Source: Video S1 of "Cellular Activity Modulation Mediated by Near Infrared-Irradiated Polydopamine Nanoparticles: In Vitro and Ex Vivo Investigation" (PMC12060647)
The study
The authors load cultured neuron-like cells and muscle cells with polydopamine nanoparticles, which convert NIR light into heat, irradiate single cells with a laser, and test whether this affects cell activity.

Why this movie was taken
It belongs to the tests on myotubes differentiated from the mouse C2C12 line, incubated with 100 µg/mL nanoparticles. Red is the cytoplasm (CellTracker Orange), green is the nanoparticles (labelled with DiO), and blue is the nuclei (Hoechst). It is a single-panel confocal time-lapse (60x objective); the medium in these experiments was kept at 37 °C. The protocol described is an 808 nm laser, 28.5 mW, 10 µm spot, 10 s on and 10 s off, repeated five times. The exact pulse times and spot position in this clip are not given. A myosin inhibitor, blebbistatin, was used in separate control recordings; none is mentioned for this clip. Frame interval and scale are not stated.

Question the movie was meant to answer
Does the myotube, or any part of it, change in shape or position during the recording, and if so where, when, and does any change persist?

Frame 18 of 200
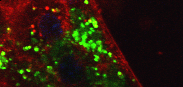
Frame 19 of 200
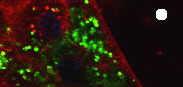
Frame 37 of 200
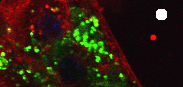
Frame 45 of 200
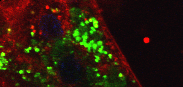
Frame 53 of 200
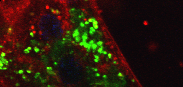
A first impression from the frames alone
The loaded patch spreads while the laser is on and draws in when it is off, opposite to direct thermal contraction. In all five presumed pulses the particle group lengthens and the upper margin moves outward; in every off period both move back. Established knowledge: warmed skeletal myofibrils shorten during heating. Inference: warming lowers local tension (faster cross-bridge detachment, faster Ca2+ reuptake, softer links), so the tense surroundings stretch the patch, and tension returns on cooling. Swelling, or heat-driven shortening outside the field that pulls on the patch, could look the same. The phase relation repeats five times; the mechanism is unknown.

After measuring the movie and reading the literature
Laser-heated patch of muscle cell spreads, not shrinks
In one cultured muscle cell, in 5 of 5 laser pulses, the warmed patch of about 10 µm widened in the image plane and drew back after the laser stopped, although the authors describe the movement as a contraction; the cause is untested.

What is missing comes first. There is no force, calcium or z data and no second movie, so the cause cannot be settled. What can be measured is how one heated patch in one cell changes shape, five times.

The marker appears five times. In each case the dyes dim by about a fifth in a round region and recover, centred where Fig 6a draws the laser spot. Marker on therefore means laser on.

In 5 of 5 pulses the particles in that region move apart, by 6-13% in area, and in 5 of 5 off periods they move together by 8-10%. A group away from the spot in the same cell changes by -3 to 0%. Still frames give 0.1%, and an artificial 6% dilation with dimming is read as 5.9%. Both in-plane axes lengthen in every pulse. Movement peaks near the spot edge and fades beyond it. The upper margin steps out by 0.5-1.8 px, about 0.15-0.5 µm, and back.

Some results narrow this. Spreading is lopsided: strong right and upward, slight to the left. The lower margin hardly moves. More than half of the opening comes within about two frames of the dimming, with a slower remainder. Particles become slightly sharper and narrower while heated, so a focal or optical contribution is not excluded. The upper margin finishes 1.4-2.7 px inside its starting line, so there is also net drawing-in over the recording.

The paper reports that blebbistatin nearly abolishes displacement, which argues against plain swelling or a heat lens; expansion of warm water is far too small (established knowledge). Two myosin-dependent readings remain. Heat may lower tension or soften the patch, which its tense surroundings then open: my preferred reading, at 0.40. Or heat may activate myosin, as in isolated myofibrils, with shortening through the thickness or in the cortex pushing contents sideways: 0.30. Blebbistatin would block both. Traction force and z-stacks would separate them.

The paper calls this contraction, yet its kymograph shows the edge moving away from the cell interior during heating. It does not map the patch or discuss direction. What is left as new is the two-axis dilation. Among opened papers, the nearest besides the source is a review reporting membrane extension toward heat in rounded cells. Ferdinandus 2022, the closest experiment, could not be opened, so novelty is provisional.

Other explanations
1. Heat-activated contraction that looks like spreading: shortening through the thickness, or cortical squeezing. For: blebbistatin, heat-induced shortening of myofibrils and C2C12 contraction. Against: no in-plane axis of the spot shortens in 5 of 5 pulses. Needs z-stacks. 0.30. 
2. Shortening outside the patch, or out of view, pulling it open. Against: motion decays away from the spot; left group unstrained. Limited by the small field. 0.08. 
3. Swelling or thermal expansion. Water expands about 0.2% for 5.5 °C (established knowledge) against 6-13% seen; swelling should not need myosin. 0.08. 
4. Optical or focal change. For: large early component, sharpness up 8-18% during pulses, particle width down about 2-4% in the spot at onset. Against: particle number shows no consistent change; slow component and lasting recovery; a heat lens should survive blebbistatin; left group unaffected. As the main cause 0.12; as a partial contributor not excluded. 
5. Tracking bias from dimming. Against: synthetic test passes. About 0.02.

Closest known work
Nearest opened: PMC12060647 (source): same experiment; plots the outward edge step and calls it contraction. New here: the patch dilates on both in-plane axes, with an unstrained region in the same cell. 
PMC8921355 (opened, review): mitotic HeLa membrane extends toward a heat source through imbalanced actomyosin contraction (Oyama 2015). Same: outward on the hot side, actomyosin. Differs: rounded cell, bleb, external gradient. 
PMC10591409 (opened): heated myofibrils shorten about 2%, reversibly; opposite sign. 
PMC11609584 (opened, review): describes Ferdinandus 2022, a C2C12 subcellular heat spot, as locally restricted contraction. 
PMC9245347 (Ferdinandus; tried, unavailable): direction could not be checked; may already show this. 
PMC8654997 (abstract only): optogenetic local relaxation of actomyosin, without heat.

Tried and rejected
Inverted marker: rejected by dye dimming. Whole-frame drift or zoom: left group unstrained. Duplicate frames: none. Bleaching: intensity recovers. Whole-map onset/offset correlation was only 0.07: the maps include background tiles that do not track, and onset and offset vectors oppose, so I do not use it; the fits inside the spot replace it. The a check 'null' within off periods shows motion as large as the steps: this is continuing inward recovery; the clean null is the pre-laser period. My first statement that motion lags temperature by seconds was too strong: more than half is early. 'Outward in all directions' was also too strong: leftward motion is slight. The first margin tracer failed below s=55; the second was unstable at s=18. Edge steps look smaller than in Fig 6c; scale is approximate and the mismatch is unresolved. Literature searches were limited to open papers.

